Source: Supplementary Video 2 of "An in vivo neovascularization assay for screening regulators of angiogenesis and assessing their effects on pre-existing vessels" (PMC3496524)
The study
The authors place a fibrin-collagen gel on the chorioallantoic membrane (CAM) of living chick embryos. A nylon mesh (300 µm openings) lies between gel and CAM, so vessels that grow up through the mesh can be told apart from pre-existing ones. Growth factors and drugs are tested on both.

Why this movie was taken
It is part of a check on whether human VEGF-A acts on chicken vessels. Six days after implantation, TRITC-dextran (155 kDa, shown in red) was injected into the blood; red reports where this tracer is. The area with vessels growing through the mesh was first imaged for 15 min with saline (a separate movie). Then 10 µl of human VEGF-A (200 ng/ml) was applied on top and imaging continued for about 15 min: this movie. Single panel, fluorescence stereomicroscope, stated rate 1 image per second. Printed clock runs from 10:56:26 to 11:11:10; the exact moment of VEGF-A addition is not marked. Scale bar 100 µm.

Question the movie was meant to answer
Does the amount or distribution of the tracer in and around the vessels change after human VEGF-A is applied, and if so, when and where?

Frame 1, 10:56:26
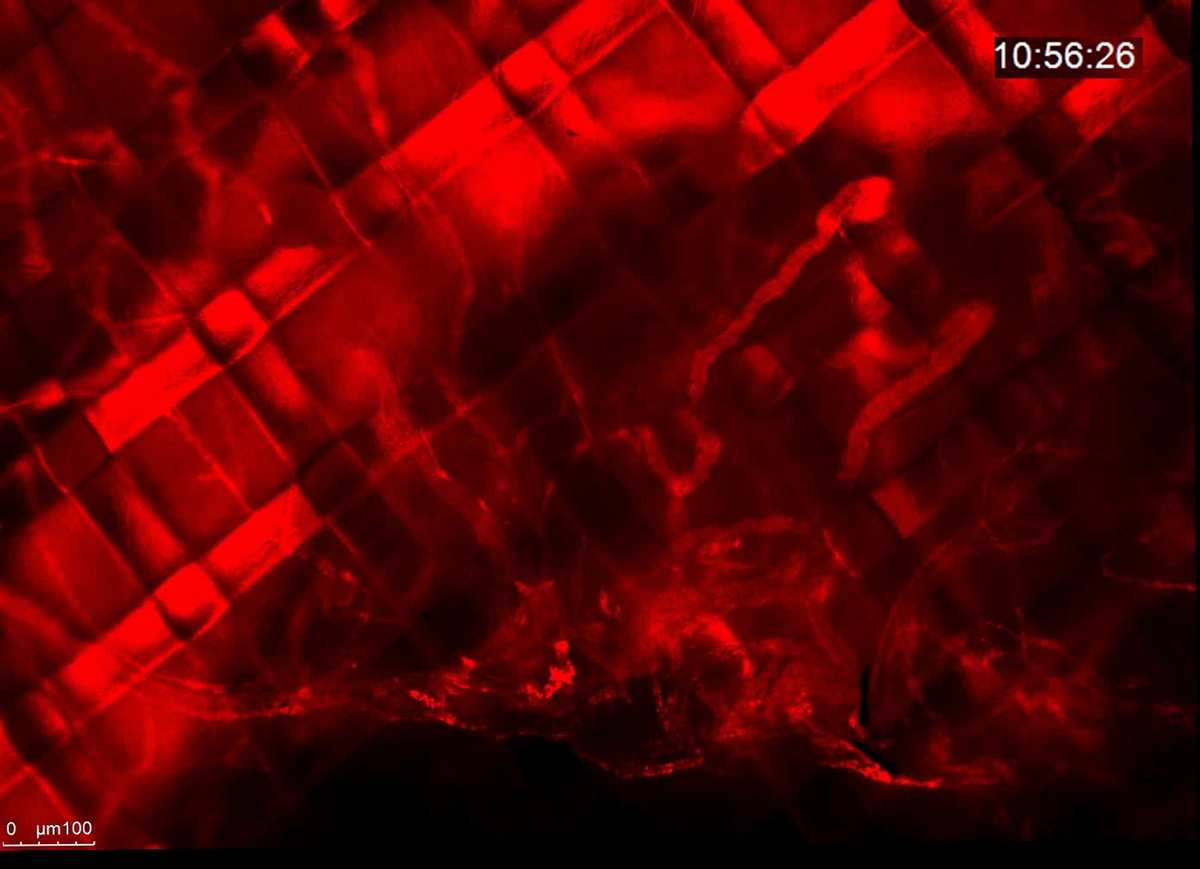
The chick's CAM vessels have sent branches up through the mesh into the fibrin-collagen gel over six days, and these new vessels now carry blood plasma labelled with 155 kDa dextran. Each is a tube of endothelial cells whose junctions normally hold back most of so large a molecule, although young vessels with few supporting pericytes are often leakier. In mouse skin, VEGF-A loosens endothelial junctions and starts leakage within about two minutes (PMC6048163), through VEGFR2, Src and VE-cadherin (PMC4814575). The experiment asks whether the chick receptor responds this way to the human protein.

At this moment several tortuous vessels, roughly 25-30 µm wide by the printed bar, are filled with tracer and have fairly distinct walls, so they connect to the circulation and retain much of the dextran. That bar makes the mesh openings only about 140 µm instead of 300, so true sizes may be about twice those read from it. A denser tangle near the dark, tracer-poor margin is surrounded by haze and granular deposits, which are already present in the saline movie of this field and may be earlier leakage, uptake by cells or deeper vessels. The bright mesh squares and fibres cannot be read as vessels. Because the time of VEGF-A addition is unmarked, this frame is only a provisional baseline.

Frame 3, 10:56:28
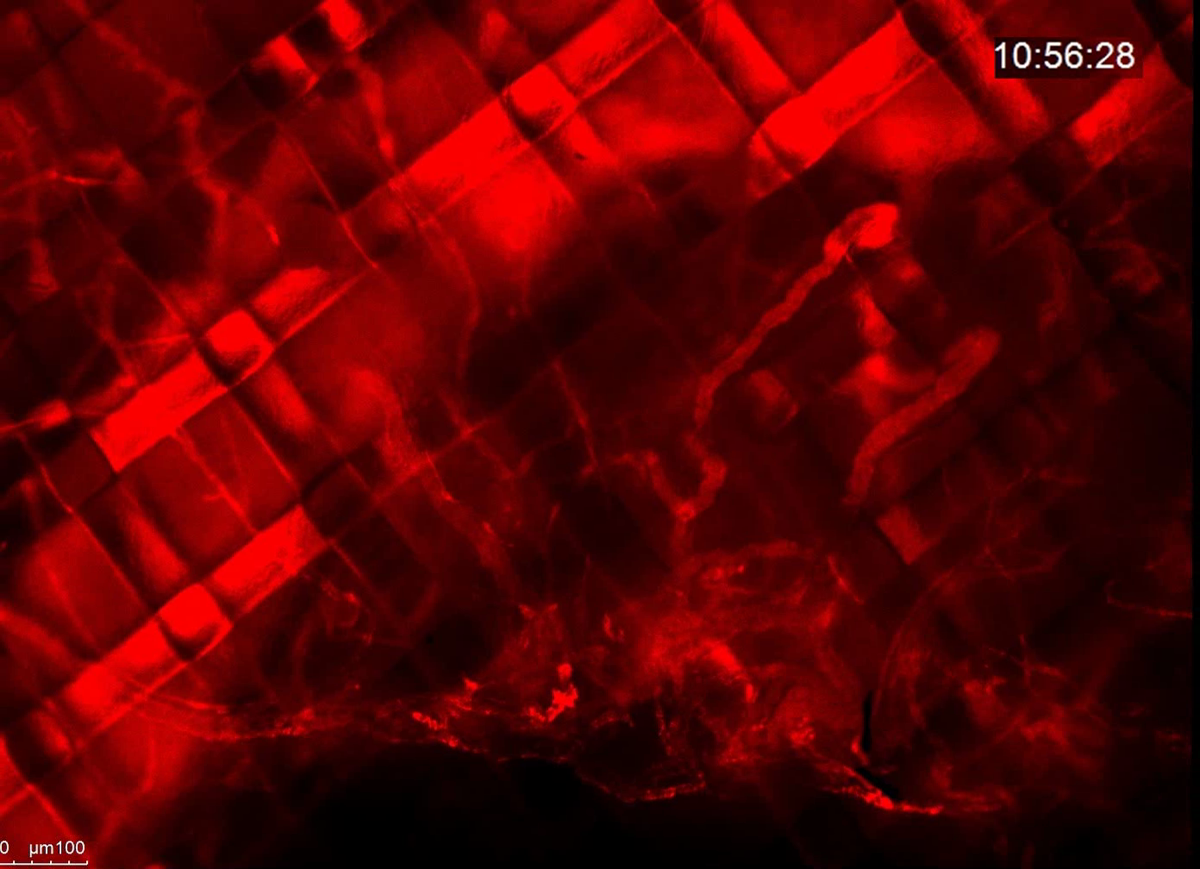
The new vessels keep their plasma tracer over these two seconds, with no sign that the endothelial barrier has opened. The long tortuous vessel and its thicker neighbour keep the same width, brightness and sharp edges, and the gel beside them stays as dark as before. The haze and granular deposits around the tangle also look unchanged.

Vessels, mesh and deposits all shift together by about a vessel's width, so no vessel has grown or changed course. Because the burned-in scale bar moves too, much of this is probably image realignment, perhaps on top of real movement of the membrane by the embryo.

The faint mottling inside the lumens probably comes from blood cells, which exclude dextran and leave gaps in the labelled plasma, but single cells cannot be followed here to show flow. Two seconds is also very short for junctions to loosen and a 155 kDa molecule to spread visibly, so this says nothing yet about whether the chick endothelium responds to human VEGF-A.

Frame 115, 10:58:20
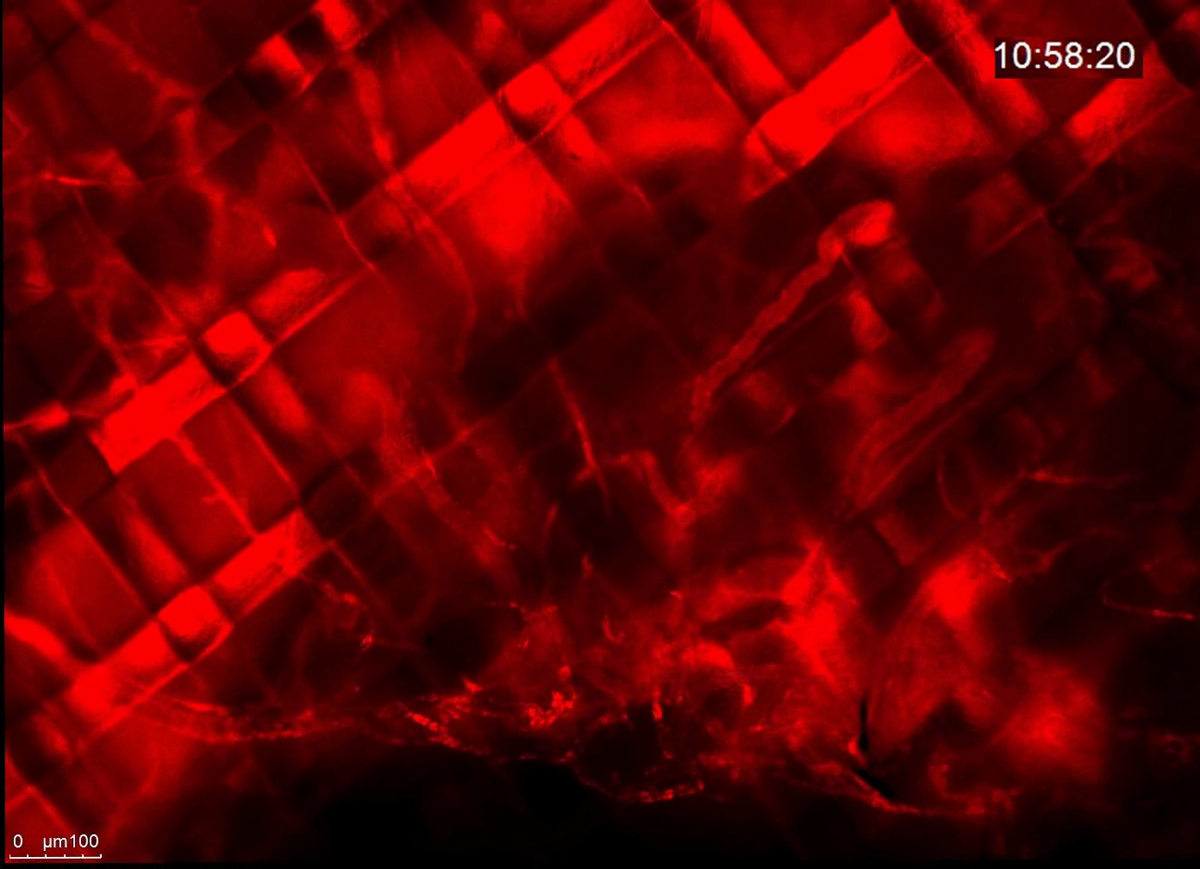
Plasma tracer is now collecting outside recognisable vessels, the first sign in this movie that the endothelial barrier may be opening. From about 10:56:55 dextran builds up in the upper tangle and in two areas across the dark slit, as soft-edged patches reaching roughly 100 µm, and a fainter cloud forms beside the lower loop of the long tortuous vessel. The mesh and that vessel's upper stretch brighten little, so a general rise in tracer or exposure is unlikely. In the saline movie these places brighten only slowly and form no such clouds. The onset suits VEGF-A loosening VE-cadherin junctions, but the unmarked addition time leaves a small mechanical tear possible.

The thicker vessel meanwhile loses its column of labelled plasma. Tracer vanishes first at the end nearest the tangle, at about 10:57:00, and the boundary travels some 200 µm along the lumen in about 20 s, roughly 10 µm/s. The paired wall lines keep their spacing, and the mesh and nearby fine branches stay in focus, so the lumen's contents changed rather than its depth or calibre. Tracer-poor blood, perhaps crowded with red cells, probably crept in; the lumen has partly refilled by 10:58:20. The saline movie shows this vessel joining the tangle's arching vessels, so the leak may be disturbing its flow.

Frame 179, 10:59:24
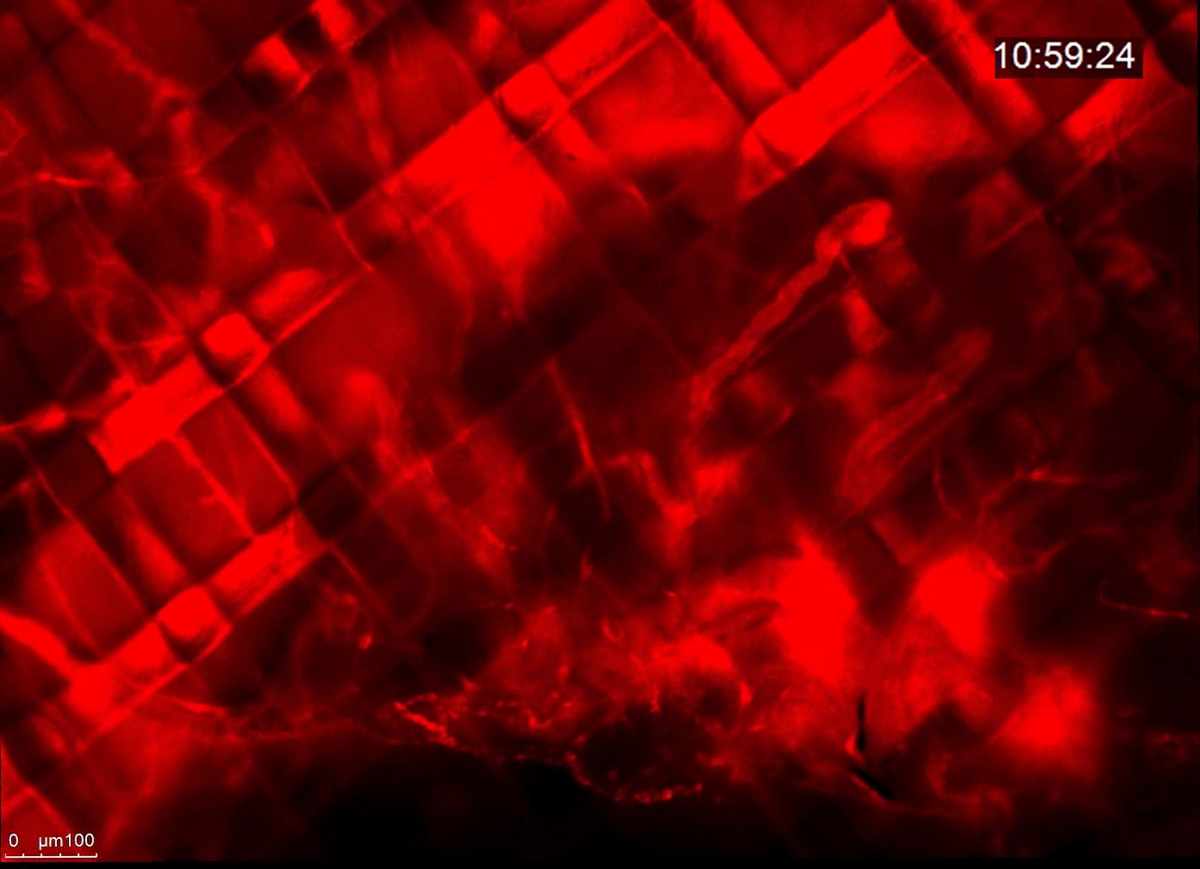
The new vessels keep losing plasma into the surrounding gel, and more of them now take part. The three patches around the tangle and slit intensify over this minute, and the tangle patch fills much of the dark oval gap beside it, which fits dextran spreading between vessels. The lower loop of the long tortuous vessel is gaining a cloud of its own that softens its walls, and a second new patch rises around a wide vessel between the tangle and the mesh. Continued build-up means perfused vessels supply tracer faster than it disperses. Probably blood pressure drives plasma through open junctions, and diffusion carries it tens of micrometres further. The patch centres now look saturated, so further accumulation there would be hidden.

The long tortuous vessel's upper stretch keeps sharp walls without a halo, so leakage differs even along one vessel. In the thicker vessel a brighter slug of plasma creeps along the lumen around 10:59:00, at several micrometres per second; the lumen then dims and refills from about 10:59:15, so its perfusion looks slow and intermittent.

Granules along the tracer-poor margin blur, so focus drift contributes, but it explains these separate patches poorly. VEGF-A remains a plausible cause, though local tears are not excluded.

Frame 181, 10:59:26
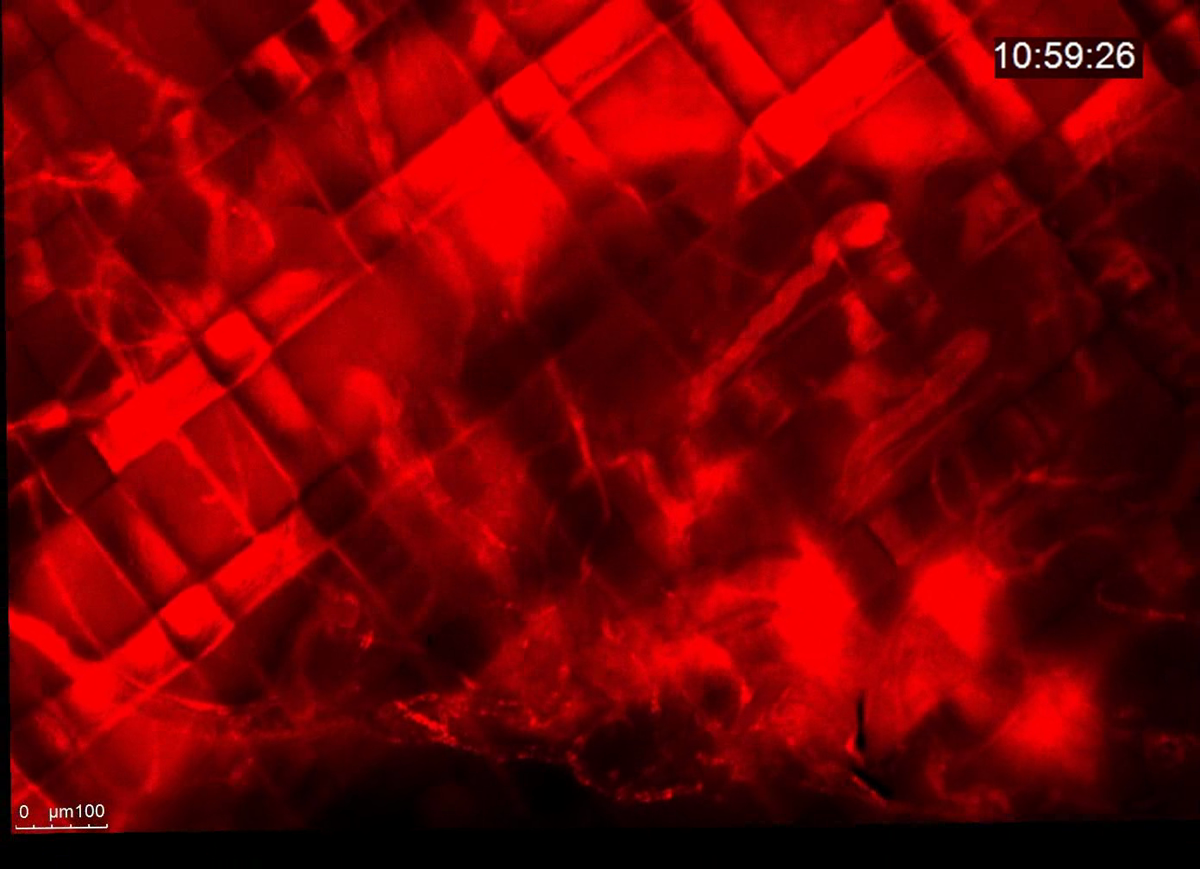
The leak holds steady over these two seconds. The dextran patches around the tangle and slit keep their size, soft borders and saturated centres, the fainter clouds at the long tortuous vessel's lower loop and beside the mesh persist, and no new site opens. A molecule of 155 kDa would probably diffuse only about 10 µm through the gel in this time, so an unchanged outline doesn't show that leakage has stopped.

What changes is the tissue's position. The vessels stay aligned while the scale bar and image edge jump by roughly 30 µm, so the membrane probably moved, perhaps from the embryo's heartbeat or body movements, and alignment corrected for it. Fine vessels on the mesh side and the paired lines of the thicker vessel sharpen along with mesh fibres, which fits a small change in depth over this short step better than fresh plasma filling or VEGF-A action. Such motion could also tug on fragile new vessels, so mechanical leakage remains possible alongside a VEGF-A response.

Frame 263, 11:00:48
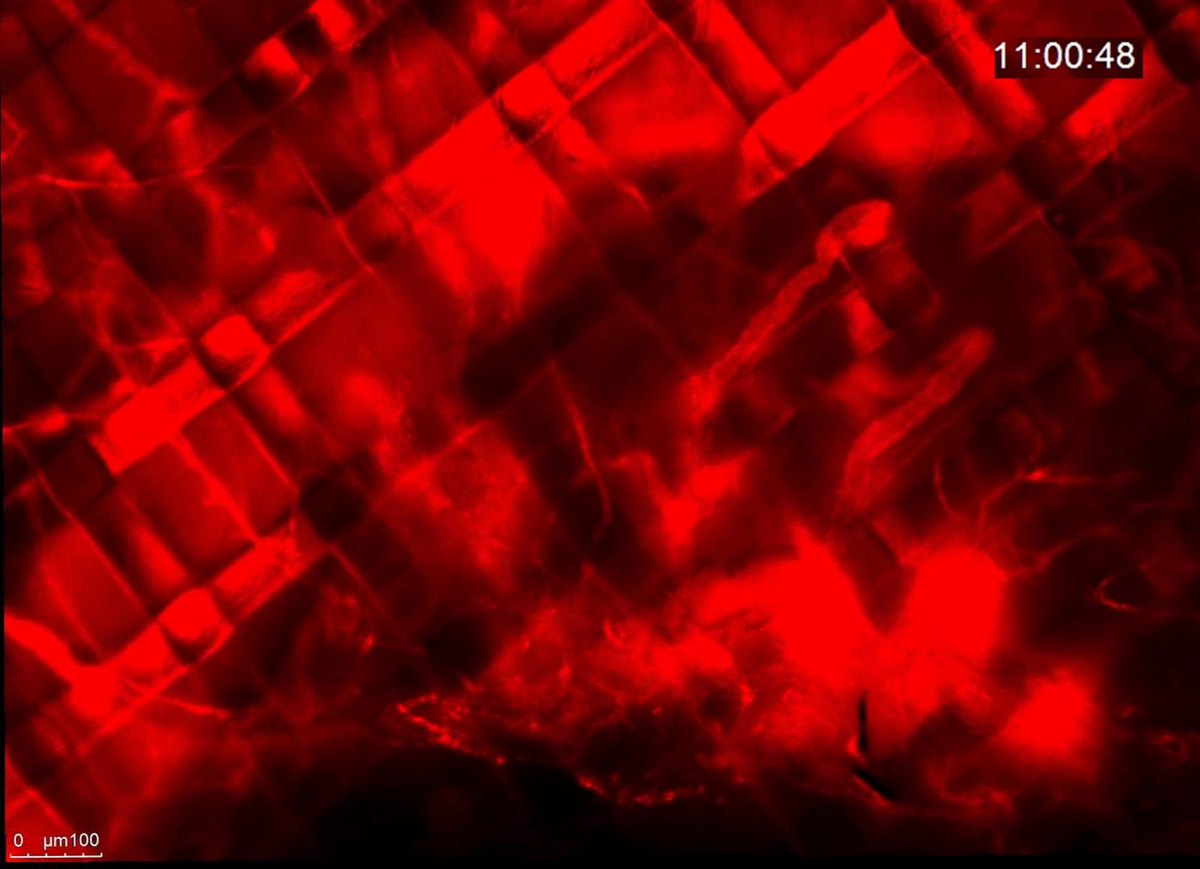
The new vessels are still losing plasma, and the leaked dextran is now joining into a larger pool. The two patches on either side of the dark wedge widen steadily over these 82 seconds, their edges advancing roughly 10-25 µm, and the tissue between them fills until its fine texture is partly veiled. The third patch also enlarges. A spread this gradual fits continued escape from the same few sites plus diffusion through the gel, although saturation hides the centres. The wedge stays dark, probably because a mesh strand excludes or shades the tracer.

Away from the pool, the lower loop of the long tortuous vessel disappears into its own cloud of dextran, which begins to climb the vessel, and the patch between the tangle and the mesh brightens as steadily. Growth at these separate places continues without another large tissue jump, so focus or motion explains it less well.

The long tortuous vessel's upper stretch keeps defined edges, and fine branches beside the pool remain thin and distinct, so leakage is still selective. The thicker vessel has refilled with labelled plasma, so flow into it has recovered. Several separate leaks fit VEGF-A loosening junctions in susceptible vessels better than one tear, but several injuries could produce the same pattern.

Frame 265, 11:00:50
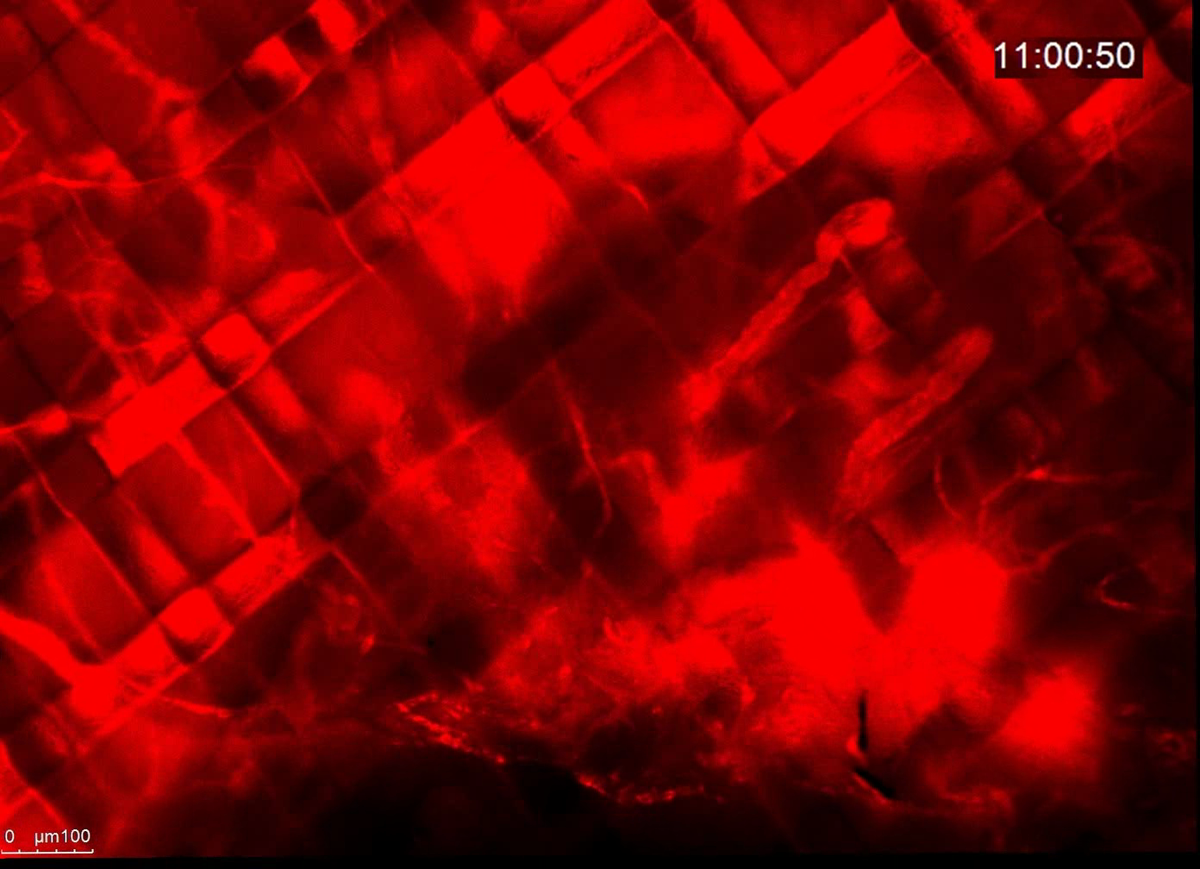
The leak shows no clear advance over these two seconds. The joined pool, the third dextran patch and the cloud around the long tortuous vessel's lower loop keep nearly the same soft outlines, and the dark wedge stays open, so plasma is probably still escaping from the same sites without visible progress in so short a time.

The whole mesh side brightens slightly at once: mesh strands, the gel squares between them and the fine vessel network all gain signal, and the network's branches and the upper walls of the long tortuous vessel look crisper. Dextran of 155 kDa cannot spread over hundreds of micrometres in two seconds, and leakage would blur vessels rather than sharpen them. A small depth change is more likely, because the scale bar jumps about 10 µm while the vessels stay aligned, as in earlier realigned tissue movements. The patch between the tangle and the mesh also looks wider in this step, which says nothing about its slower growth before.

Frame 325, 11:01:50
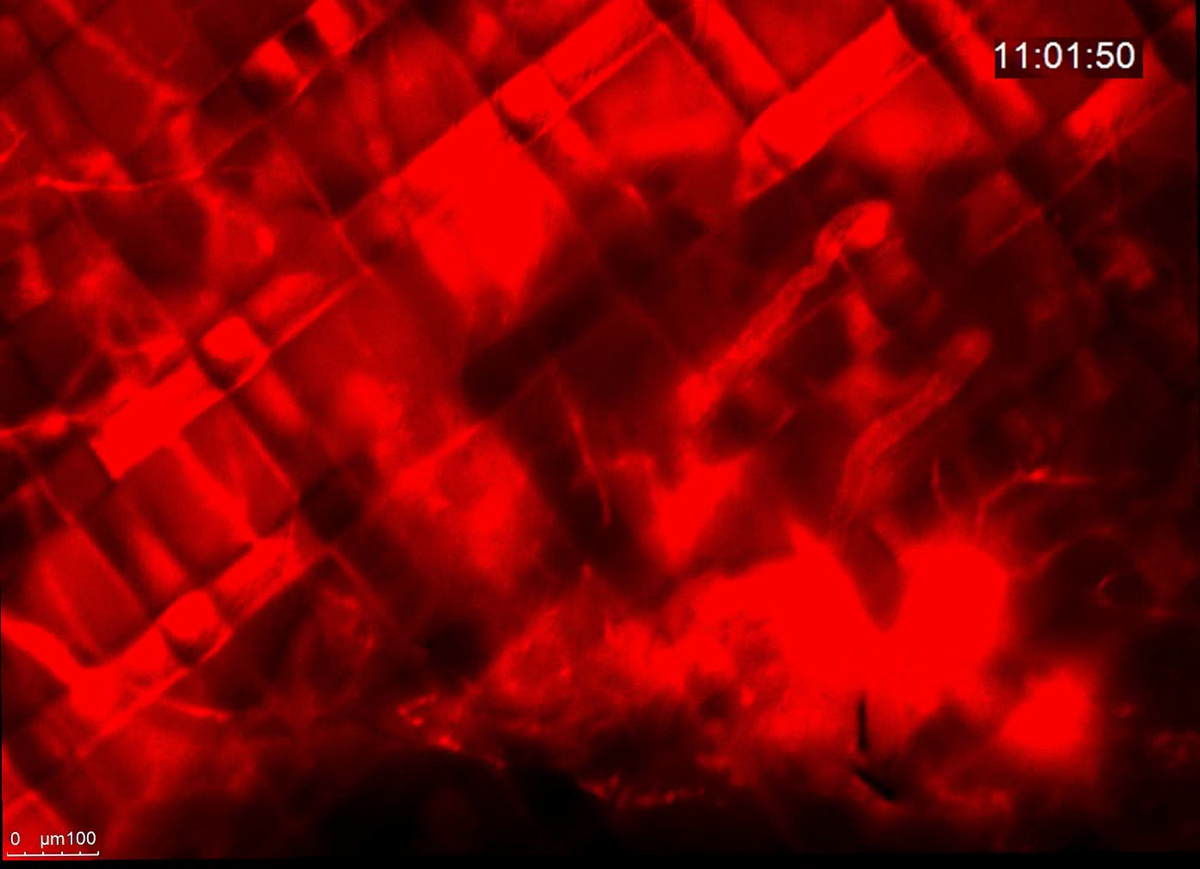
The leak is still being fed, but its growth has shifted away from the first pool. Over this minute the joined pool and the third dextran patch advance by only about 5-10 µm at their outer edges, while the tissue below the dark wedge fills in and loses more of its texture. As a pool widens, its gradient flattens and diffusion alone takes longer to push the edge outward, so this slowing doesn't show that the junctions have resealed, and saturation still hides the centres.

The cloud at the lower loop of the long tortuous vessel and the patch between the tangle and the mesh keep enlarging, so that the bright area in this part of the gel roughly doubles. These vessels therefore leak on while the first sites slow. The upper stretch of the long tortuous vessel remains a continuous tube without a clear halo.

Fine vessels on the mesh side, mesh edges and granules along the tracer-poor margin all soften, so depth drift spreads some of this light. The thicker vessel stays filled but shows paired wall lines; constriction is not established. VEGF-A and local injuries both remain possible.

